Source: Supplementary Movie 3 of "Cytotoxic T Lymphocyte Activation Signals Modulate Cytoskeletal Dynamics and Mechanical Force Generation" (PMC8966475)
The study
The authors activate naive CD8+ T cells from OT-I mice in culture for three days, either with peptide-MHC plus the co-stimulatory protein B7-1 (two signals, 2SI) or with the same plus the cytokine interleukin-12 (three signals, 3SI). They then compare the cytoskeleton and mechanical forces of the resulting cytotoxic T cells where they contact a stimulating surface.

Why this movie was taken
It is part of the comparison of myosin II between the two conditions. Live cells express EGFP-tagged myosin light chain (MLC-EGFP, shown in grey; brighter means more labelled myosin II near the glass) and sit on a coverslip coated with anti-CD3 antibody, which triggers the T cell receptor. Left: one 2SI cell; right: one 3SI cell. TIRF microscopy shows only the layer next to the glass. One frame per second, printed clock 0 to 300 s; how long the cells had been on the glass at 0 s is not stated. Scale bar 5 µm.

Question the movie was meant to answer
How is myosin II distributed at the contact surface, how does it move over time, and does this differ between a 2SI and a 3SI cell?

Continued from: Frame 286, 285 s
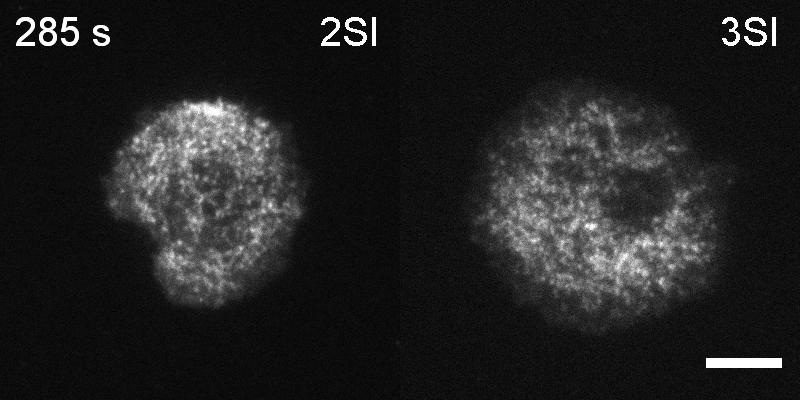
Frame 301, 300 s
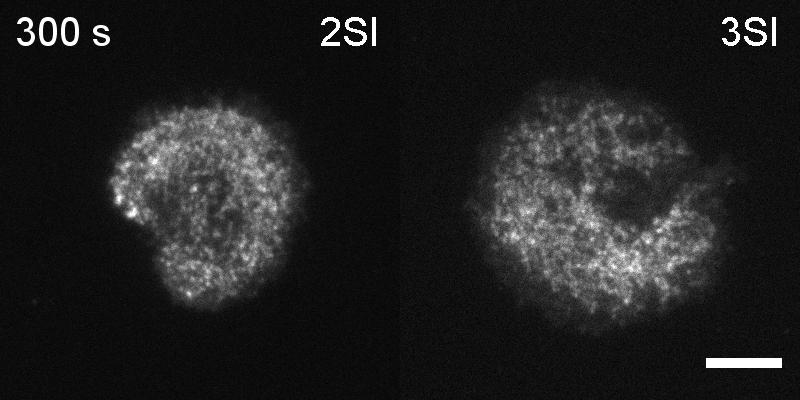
The 2SI cell disperses its upper cap, but the margin there does not recover: it keeps withdrawing by a further 0.2 µm until about 295 s and then stalls, with only a faint, spiky haze beyond it by 300 s. Loss of the cap is therefore not followed by re-advance here, unlike earlier sites. Myosin II forms a broad band bordering the dim centre and moves inward at about 23 nm/s, again faster than in the preceding minute. The notch's upper lip reloads: puncta fill it from about 295 s, then brighten along its edge as it withdraws by roughly 0.3 µm. Local filament assembly and contraction probably drive this, though adhesion loss could contribute. Concentric strands reappear around the centre at 290 to 292 s, then blur into granular mesh, so that arrangement recurs but is short-lived.

The 3SI cell keeps its broad footprint, but its ring opens into a C as the pocket's outer side loses its remaining myosin and joins the dim margin by about 290 s. A thin myosin strand along the gap's lower side points into the thin extension. Local disassembly or membrane lifting probably opens the ring. Its layout changes more slowly than the 2SI cell's, but one cell each cannot establish an IL-12 effect.

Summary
T cell receptor signalling on anti-CD3 normally drives actin polymerisation, which spreads the cell's rim, while RhoA-driven myosin II filaments pull on actin further in. MLC-EGFP shows myosin near the glass; actin, RhoA and force are not imaged.

The 2SI cell began small, ragged and diffusely labelled (0 s), doubled its contact by about 60 s, and left a notch where one stretch of edge stalled (from 36 s). It assembled an incomplete ring by 60 s, a lopsided crescent by 74 s and a nearly closed ring by 86 s. Myosin then moved repeatedly between sectors, as in the opposed caps at 154 s, probably by local assembly and disassembly, because movement around the ring was too slow. Several edges withdrew by 0.3 to 0.6 µm as myosin built up and re-advanced after it faded (154–197, 268–285 s); the upper margin did not re-advance by 300 s.

The 3SI cell was already widely spread at 0 s, with a dense central network, and still gained about a fifth in area by 119 s. The network loosened into a granular mesh around an off-centre pocket by about 86 s, and opened into a C by 300 s.

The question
The movie answers the first two parts well for these two cells, but the comparison only partly. Both cells came to hold myosin as a granular mesh around a dim region, with a myosin-poor rim (74, 217 s). In both, myosin moved centripetally: the 2SI cell's outer 1.5 µm flowed inward at 25 to 30 nm/s from 45 to 119 s, then at about 15 to 25 nm/s; the 3SI cell's at about 20 nm/s to 136 s, slowing to about 13 nm/s by 240 s. Flow nearly stopped at the centre. In other T cells on bilayers, receptor clusters and actin move inward at about 70 nm/s for two minutes, then 15 nm/s (PMC3275606). Flow therefore separates the cells less than stability does: the 3SI outline stayed nearly steady after 120 s, whereas the 2SI cell kept shifting caps with coupled edge movements (154, 177, 268–300 s). The 2SI contact levelled off at about 135 µm² and the 3SI contact at about 205 µm², so age alone does not explain size; the study's actin movie also shows a larger 3SI cell. One cell each, unknown contact age and saturated early frames still prevent attributing the differences to IL-12.

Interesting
After 110 s the 2SI edge withdraws fastest about 8 s before local myosin peaks, and this coupling is absent in the 3SI cell. Local RhoA pulses may drive contraction during assembly, but a withdrawing edge could also crowd myosin. I am moderately confident, because loading at 217–236 s caused no retraction. Imaging a RhoA sensor, F-actin and traction together, with and without ROCK inhibition, would test it.

The 3SI myosin ring opens by 290–300 s, after a brief thinning at 230–240 s, on the side where a thin extension was already present at 0 s. In naive CD4+ T cells, synapses break symmetry before motility resumes (PMC7049817), so this gap may mark an incipient front. Confidence is low, because no migration followed and membrane lifting could look similar. Longer imaging with a membrane marker would help.

The 2SI notch forms because its lips advance past a stalled, myosin-lined edge, not by retraction, and survives from 36 to 300 s despite changing myosin on both lips. Failed adhesion may maintain it more than sustained contraction does. Confidence is moderate; imaging LFA-1 or interference reflection, then acutely inhibiting myosin, would separate these. Anti-CD3 glass lacks ICAM-1, so adding it would also be informative if it is absent here.

